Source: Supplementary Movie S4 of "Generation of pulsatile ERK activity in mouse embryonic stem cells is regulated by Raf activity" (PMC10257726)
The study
The authors made mouse embryonic stem cell lines (EKAREV-NLS-EB5) that stably express a nuclear FRET biosensor for ERK kinase activity, and use live imaging to follow ERK activity in single cells under maintenance or differentiating conditions, with added growth factor or with inhibitors of the pathway.

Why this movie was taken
It belongs to the inhibitor experiments. Undifferentiated cells in maintenance medium (serum + LIF) were imaged, and the Raf inhibitor SB590885 (1 µM) was added about halfway, between time points 40 and 41 (120–123 min). The confocal images show the FRET (YFP)/CFP ratio in pseudo-colour; a higher ratio means higher ERK activity. No colour key is given in the frames; warm colours (yellow, red) probably mean a high ratio and blue a low one. The sensor is nuclear, so the coloured shapes are nuclei, grouped in colonies. One panel, one frame every 3 min, 81 frames, printed clock 0 h 0 m to 4 h 0 m. No scale bar.

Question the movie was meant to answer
Does adding the Raf inhibitor change ERK activity over time in individual cells of the colonies, and if so how, when and in which cells?

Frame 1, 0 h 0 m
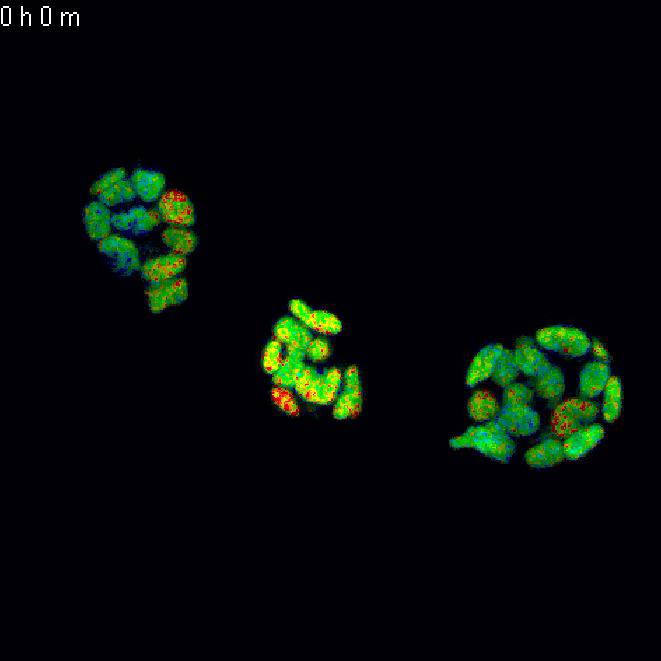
These mouse embryonic stem cells grow as three small colonies, and each carries the ERK sensor EKAREV in its nucleus. When ERK phosphorylates the sensor, it folds and FRET rises; phosphatases reverse this, so the ratio reports the balance of kinase and phosphatase activity within minutes. In such cells, ERK is known to be driven largely by FGF4 that the cells secrete themselves, plus serum factors, through FGF receptors, Ras, Raf and MEK. ERK activity pushes cells toward differentiation, while LIF, through STAT3, supports self-renewal. SB590885, due after two hours, binds Raf's ATP pocket and tests how far ERK depends on Raf. The outcome is not a given: in other cells with wild-type B-Raf and active Ras, such inhibitors can promote Raf dimers and paradoxically raise ERK signalling.

Before any drug, ERK activity already differs between cells and colonies. Nearly all nuclei in the colony lying between the other two show a raised ratio, which probably reflects shared local conditions or a clonal difference. The other two colonies are mostly low to intermediate, yet a few nuclei stand out as high beside low neighbours, so cells sharing a medium are not in the same signalling state. One frame cannot separate brief pulses from stable differences.

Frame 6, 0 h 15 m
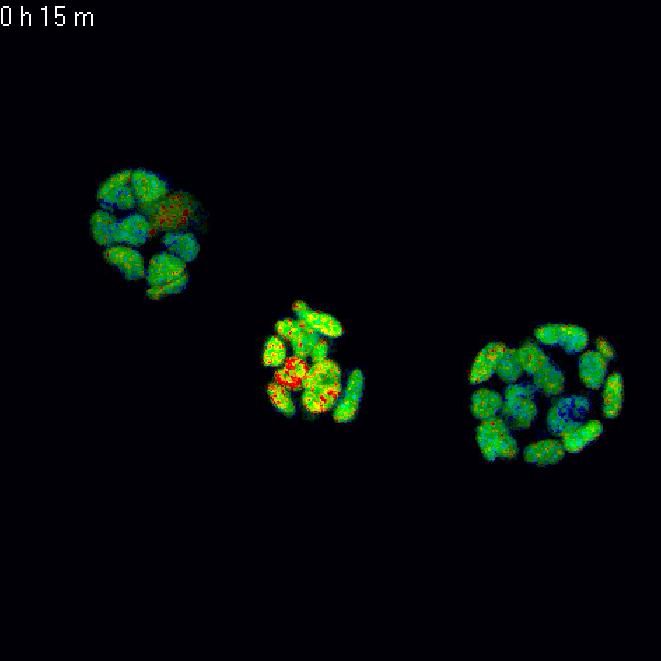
Single cells are raising and lowering ERK activity within minutes, while the differences between colonies persist, so both brief pulses and a steadier colony level are present before any drug. In the largest colony, a high nucleus falls within about 6 min and is the lowest by 15 min. In the middle colony, one nucleus drops within 3 min, a small one peaks at 6–9 min, and another turns high between 12 and 15 min. Neighbours do not follow these peaks, so the bursts look cell-autonomous, probably Raf–MEK activation cut short by phosphatases and feedback, though cells shifting through the optical section could add to the change.

Under these pulses the two lower colonies also settle slightly in the first 9 min: about 4 in 10 of their nuclei decline and none rises. This mild, shared drift may be recovery from handling, so the falls of the opening minutes are not all separate pulses.

The high cell at the edge of the third colony probably enters mitosis: at 15 min its sensor abruptly spreads and dims, as expected when the nuclear envelope breaks down. In other cells Cdk1 can also phosphorylate EKAREV, so its high ratio beforehand may not be purely ERK.

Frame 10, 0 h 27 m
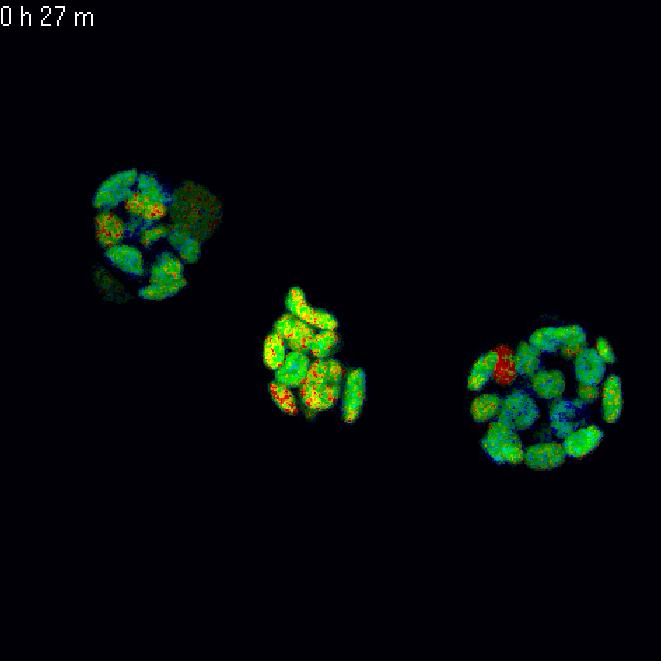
ERK activity keeps pulsing in single cells without drug, and one pulse can now be followed down. In the middle colony, the nucleus that was high at 15 min falls to intermediate by 18 min, is among the colony's lowest by 21–24 min and stays low at 27 min. The adjacent large nucleus remains high, and another above peaks around 24 min, so the fall is not colony-wide. Phosphatases and negative feedback onto Ras, Raf or MEK probably end such pulses.

In the largest colony, one nucleus turns very high between 24 and 27 min while its neighbours stay low. This could be an ERK burst or, as it is also dim, the approach of mitosis. Two more nuclei look high in the third colony, but several nuclei shift in the optical section here, so new cells may have entered it.

The suspected mitotic cell remains a rounded, diffuse sensor pool for 12 min, supporting nuclear envelope breakdown; no daughter nuclei are visible yet.

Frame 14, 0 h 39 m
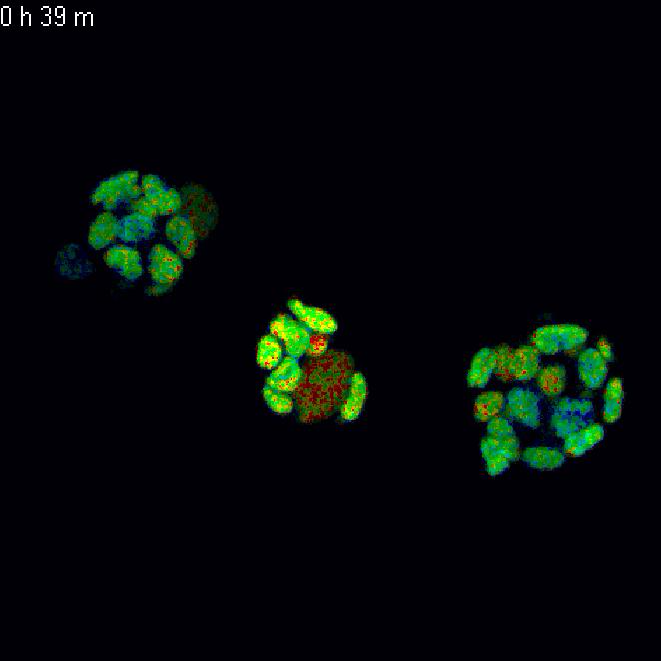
A second cell probably enters mitosis, now in the middle colony. Its large nucleus climbs to a very high ratio by 33 min, then enlarges and dims at 36 min, and by 39 min the sensor fills a broad, rounded area, as expected when the nuclear envelope breaks down and the sensor mixes with the cytoplasm. Because the ratio rises before the sensor spreads, as in the first such cell, Cdk1 probably phosphorylates EKAREV along with or instead of ERK, so this peak should not be counted as a plain ERK pulse. The first cell is still a diffuse pool after 24 min, with no daughter nuclei visible in this section.

On the third colony's opposite flank, another cell is probably already leaving mitosis. Its very dim, diffuse sensor enlarges into view by 30 min, stretches away from the colony at 33 min, and from 36 min is a separate, rounded, low-ratio body. Elongation with loss of ratio fits anaphase and falling Cdk1 activity, although only one likely daughter is in the section.

The very high nucleus in the largest colony loses signal from 33 min and sits at a moderately raised ratio by 39 min without spreading, so an ERK burst now looks likelier than mitosis, though movement in depth may contribute. In the third colony, the two high nuclei fall by 30–33 min, while most of the middle colony stays raised.

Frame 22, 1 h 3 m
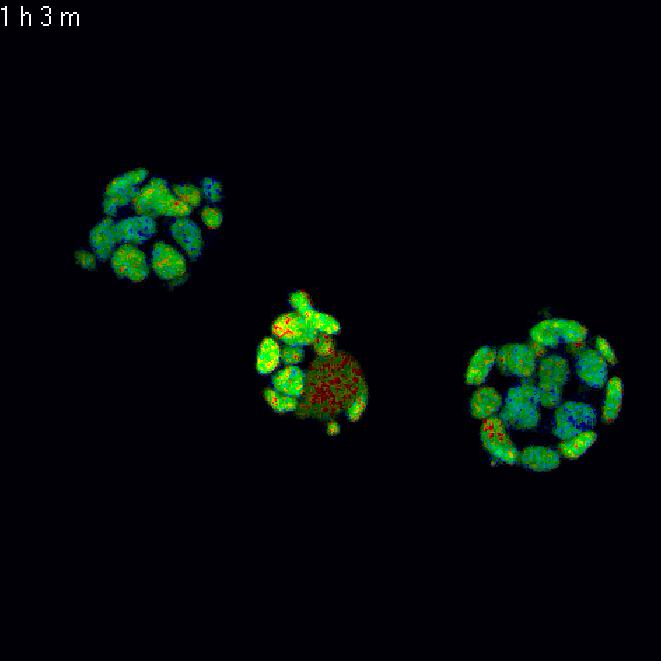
The first suspected mitotic cell, at the edge of the third colony, has almost certainly divided. Its single diffuse sensor pool is still present at 42 min, but by 48 min two dim, low-ratio areas lie in its place, and by 60–63 min two small, brighter nuclei sit there, as expected when envelopes re-form and re-import the sensor. On the opposite flank the rounded low-ratio body also shrinks from 45 min into a small nucleus that brightens by 63 min, supporting division there too. The drop from a raised to a low ratio at division fits Cdk1 shutting off and phosphatases stripping the sensor, which strengthens the view that mitotic ratios are not plain ERK readings. The second cell remains a diffuse pool at 63 min, about 24 min after its sensor spread.

Other cells keep pulsing. In the middle colony, the nucleus beside the mitotic cell jumps to very high between 51 and 54 min and has fallen by 60 min. A small nucleus nearby is high at 39–42 min and again at 60 min, so single cells can probably fire repeatedly. In the third colony one nucleus spikes at 54 min while an upper and a lower neighbour rise more modestly, and all subside by 60–63 min. This small burst is therefore partly shared, through a local ligand such as FGF4 or by chance.

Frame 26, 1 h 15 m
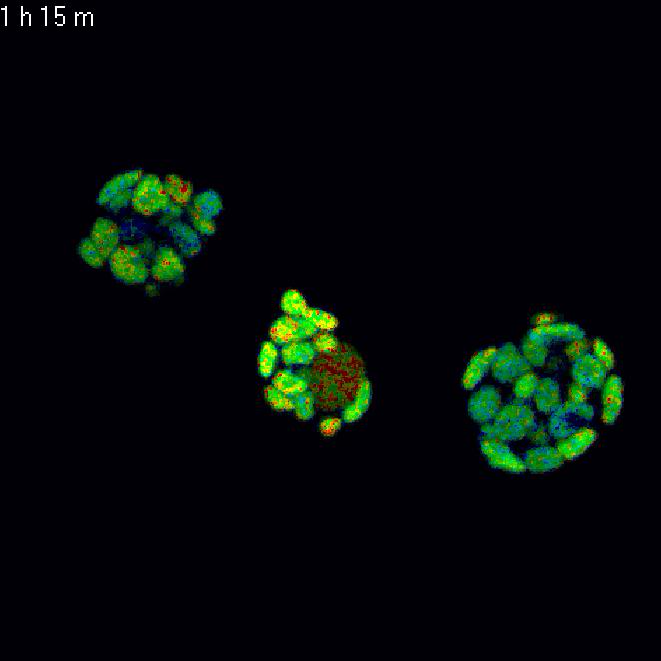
A pulse now runs its full course in the middle colony. The nucleus beside the mitotic cell starts at an intermediate ratio, rises at 66 min, peaks very high at 69 min, is falling at 72 min and is back to intermediate by 75 min. It is probably the same cell that fired at 54 min, which would mean about 15 min between peaks. The nucleus touching it also rises and falls, and one along the colony edge is raised at 66–69 min. Bursts may therefore sometimes be loosely shared, through a local ligand such as FGF4 or by chance, so my "cell-autonomous" reading was too strict.

The likely daughter nuclei in the third colony enlarge, consistent with continued nuclear regrowth, yet one stays low while the other is somewhat higher. The second mitotic cell remains a diffuse pool after 36 min. In the largest colony, the high rim nucleus falls by 66 min; several rim nuclei remain above the mostly low interior, so position may also set ERK level.

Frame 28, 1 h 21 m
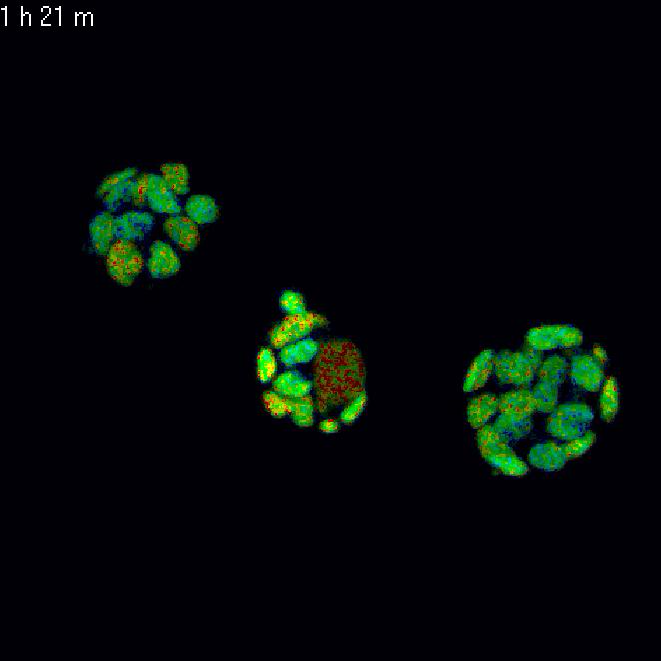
ERK activity still rises and falls in single cells without drug, and one pulse is brief. The small nucleus at the tip of the middle colony goes from intermediate to high by 18 min past the hour and is lower than it began by 21 min. Two interior nuclei of the same colony decline over these 6 min while a nucleus at the flank stays high, so neighbours sharing local FGF4 still differ. Intracellular feedback and phosphatases probably set how long each burst lasts.

In the third colony, one low interior nucleus becomes raised within 3 min and stays so, although the colony shifts in the section and a different cell may have appeared. In the largest colony, two nuclei inward of the rim also rise modestly. This narrows the rim–interior difference and weakens my idea that position sets ERK level.

The mitotic cell remains a single diffuse, high-ratio pool after about 42 min, longer than the roughly 33 min in the first cell. Cdk1 is probably still active, perhaps because the spindle checkpoint has not been satisfied.

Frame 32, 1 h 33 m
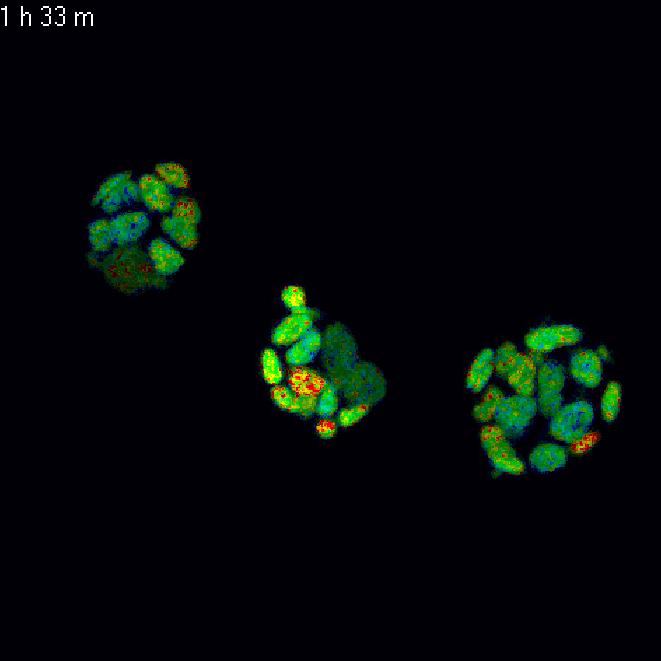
The long-delayed mitotic cell in the middle colony now exits mitosis, about 55 min after its sensor first spread. Its ratio is high until 1 h 24 m and falls over the next 9 min. The cell elongates at 1 h 30 m and forms two low-ratio lobes by 1 h 33 m, fitting anaphase and the start of cytokinesis. Cyclin B destruction probably shuts off Cdk1, letting phosphatases win. The fall begins before the lobes appear, again tying the mitotic ratio to Cdk1 more than ERK.

A third cell probably enters mitosis, at the edge of the third colony: its nuclear ratio climbs to 1 h 27 m, then the sensor spreads and dims at 1 h 30 m.

ERK pulses continue. A nucleus beside the dividing cell starts rising at 1 h 27 m, peaks at 1 h 30 m and is falling 3 min later; a small edge nucleus peaks with it. Signals from the dividing cell could link them, but the intervening nuclei do not fire, so coincidence remains possible.

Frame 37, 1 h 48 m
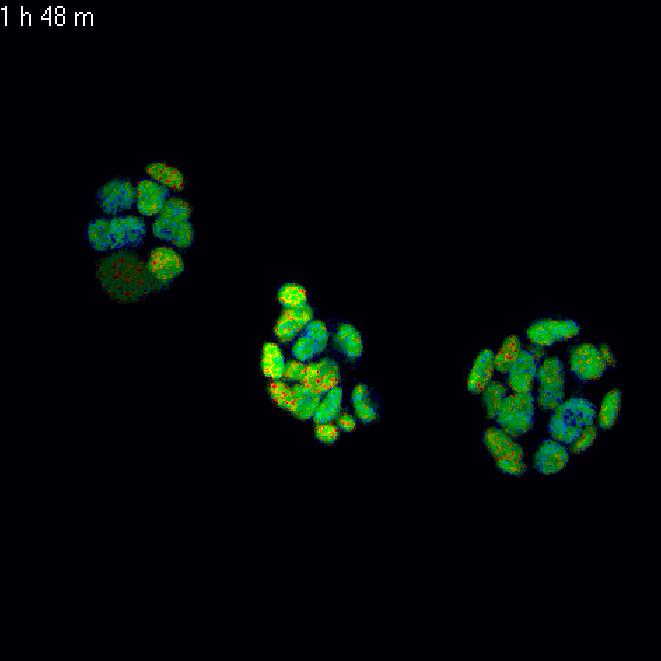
The two daughter cells in the middle colony separate and rebuild their nuclei. Their sensor is still diffuse and reaches its lowest ratio at 1 h 39–42 m, then gathers into compact nuclei at 1 h 45 m that are bright by 1 h 48 m, as expected when new envelopes re-import it. Both nuclei now read low to intermediate, so phosphorylation probably resumes in early G1, although the earlier, dim readings are less certain.

Nearby, the interior nucleus that peaked at 1 h 30 m falls to intermediate by 1 h 39 m. Probably the same cell then rises again, fires strongly at 1 h 45 m and is already falling at 1 h 48 m. This 15-min interval matches the earlier pair of pulses and suggests a refractory feedback cycle. A flank nucleus peaks at 1 h 39 m, during its neighbour's trough, which argues against a shared trigger here.

The third colony's mitotic cell remains a diffuse pool after 18 min, while the largest colony's very high rim nucleus subsides. With no drug yet, this is the pulsing baseline.

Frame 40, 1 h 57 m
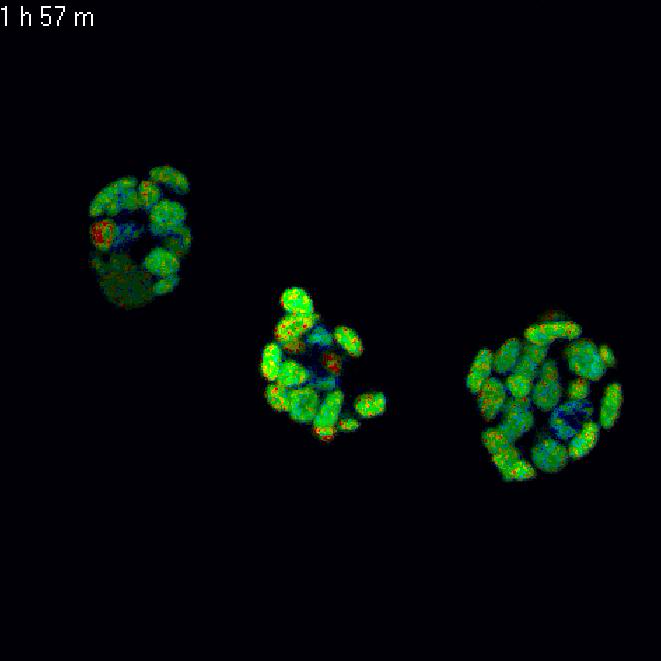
The two new daughter cells of the middle colony are switching their sensor back on. Both nuclei, low to intermediate at 1 h 48 m, climb over the next 9 min, and the outer one already looks raised at 1 h 57 m. With Cdk1 off after division, this rise probably reports ERK activity returning in early G1. In other mouse embryonic stem cells, ERK pulses are most frequent early in the cell cycle [PMC8918804].

ERK activity is also still pulsing in single cells just before the drug is due. In the third colony, an edge nucleus is low until 1 h 51 m, rises by 1 h 54 m and is very high at 1 h 57 m, while the nucleus touching it stays low. This looks like another burst that spreads poorly between neighbours, although its dimness leaves an approach to mitosis or a change of cell possible. In the middle colony, the interior nucleus that fired at 1 h 45 m falls to intermediate by 1 h 51 m. Interior nuclei shrink and new ones appear in all three colonies, suggesting a focal shift, so the dim, high-ratio nuclei now inside the middle colony may be newly sampled cells rather than new bursts.

The third colony's mitotic cell is still undivided after about 27 min, but its ratio has begun to fall, perhaps as Cdk1 activity declines.

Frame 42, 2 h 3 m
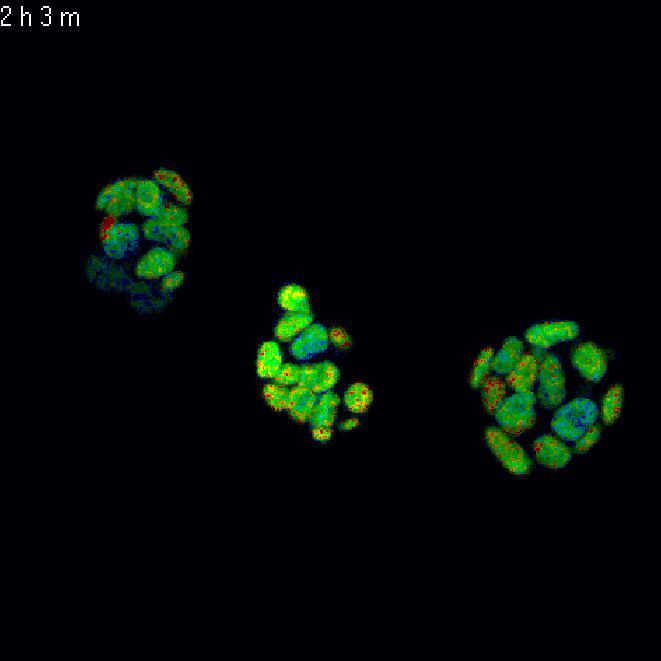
ERK activity shows no uniform response in the first frame after SB590885, which is at most 3 min into treatment. Most nuclei in the middle colony stay raised, and highs and lows persist elsewhere. In the largest colony, one nucleus near the rim and one interior nucleus do rise between 2 h 0 m and 2 h 3 m, and the colony as a whole edges up slightly. This could be early paradoxical Raf activation, but it is no larger than earlier spontaneous pulses. The two daughter cells of the middle colony are at a raised ratio, but their climb began before the drug, so it continues their early-G1 reactivation. The upper edge nucleus of the third colony had also begun rising by 2 h 0 m, while a small edge nucleus of the middle colony peaks then and falls, so drug entry and Raf binding need more time to judge.

The third colony's mitotic cell divides about 33 min after its sensor spread, matching the first cell. Its ratio drops further by 2 h 0 m, and two low-ratio areas appear at 2 h 3 m, consistent with Cdk1 inactivation before chromosome separation rather than Raf inhibition. The colony's very high edge nucleus narrows to a sliver without dropping, probably because it leaves the section.

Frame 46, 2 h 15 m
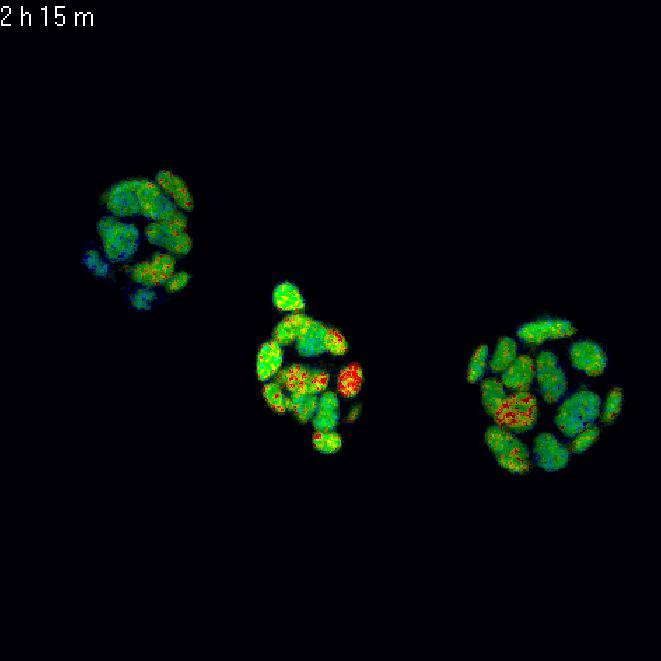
ERK bursts continue up to 15 min after SB590885, so Raf inhibition has not shut the pathway down in these cells. The strongest and longest activity in the middle colony belongs to the two sister cells from the delayed mitosis. The outer sister climbs to a very high ratio by 2 h 12 m and stays high at 2 h 15 m; the other peaks around 2 h 9 m and only eases. Both are about 40 min past division, so a new mitosis cannot explain their high ratio. Strong early-G1 ERK signalling is likelier, and paradoxical Raf activation could add to it.

One or two interior nuclei also jump between 2 h 9 m and 2 h 12 m and are already falling 3 min later, which suggests that feedback and phosphatases still work. The colonies do not move together: more than half of the middle colony's nuclei have risen since just before the drug, while about as large a share of the third colony's have fallen. In the largest colony, the two nuclei that rose at 2 h 3 m subside by 2 h 12 m, so that was not a lasting response; another nucleus bursts at 2 h 15 m.

The third colony's daughter cells condense their diffuse sensor into small, low-ratio nuclei by 2 h 12–15 m, so mitotic exit proceeds with drug present.

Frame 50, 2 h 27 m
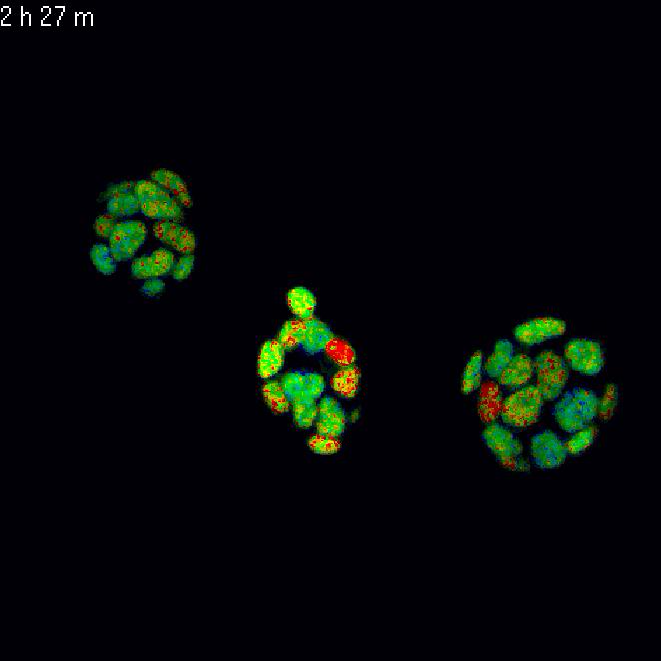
ERK is neither shut off nor locked on 24–27 min after SB590885, but activity now rises more widely. The third colony, until now mostly low, climbs between 2 h 18 m and 2 h 24 m: most of its nuclei gain ratio together, chiefly the upper group and one flank nucleus, and they hold it to 2 h 27 m. The largest colony also sits a little above its earlier level. Paradoxical Raf activation could begin this way, although similar colony averages were briefly reached before drug.

In the middle colony, the interior cluster falls by 2 h 18 m and stays low to intermediate. The tip nucleus rises, peaks at 2 h 21 m and is easing by 2 h 27 m. The two sister cells stand out: the outer one stays very high with only small dips, and the other climbs to very high by 2 h 27 m, about 55 min after their division. Such prolonged activity in both sisters probably reflects a shared state, either early G1 or signalling components inherited from the mother, with any drug effect on top.

In the largest colony, the bursting nucleus falls by 2 h 21 m and partly recovers, while the nucleus beside it becomes very high. The third colony's newest daughter nuclei enlarge and their low ratio edges up, consistent with sensor phosphorylation resuming in early G1 despite the inhibitor.

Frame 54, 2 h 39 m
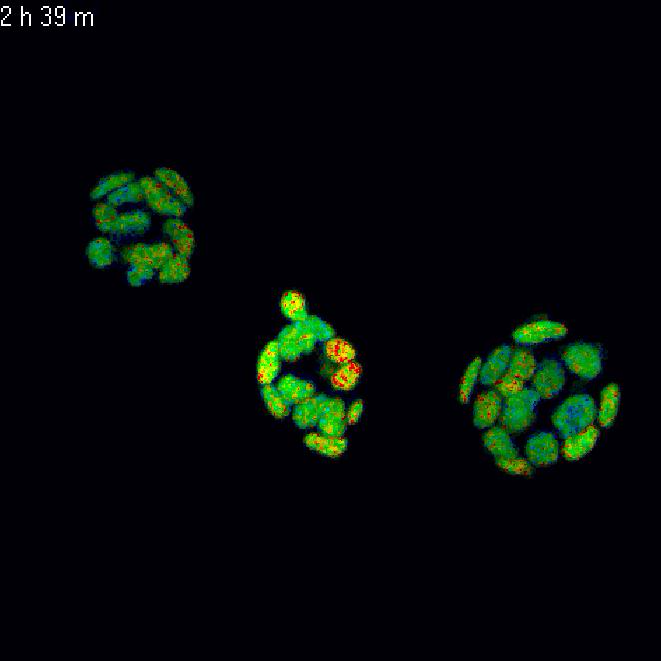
About 39 min after SB590885, ERK activity stays raised or keeps re-firing in the two sister cells on the middle colony's flank, while several other bursts die away. The upper sister is very high at 2 h 27 m, dips by 2 h 30–33 m, rises again at 2 h 36 m and eases by 2 h 39 m. The lower rebounds at 2 h 30 m and then eases too. Neither returns to baseline between peaks, so Raf–MEK input probably persists there against feedback. Because both were born together about an hour earlier, early G1 or an inherited state explains the pair at least as well as local ligand or paradoxical Raf activation.

Elsewhere in that colony, the tip, lower-flank and one upper nucleus settle toward intermediate. In the largest colony, the very high nucleus falls from 2 h 33 m and some interior neighbours decline, although a lower rim nucleus bursts at 2 h 33–36 m. The third colony's shared rise eases only slightly. Fewer extreme nuclei could mean partial, delayed damping, but the change is small and within pre-drug variation, and focal shift alters which cells are sampled.

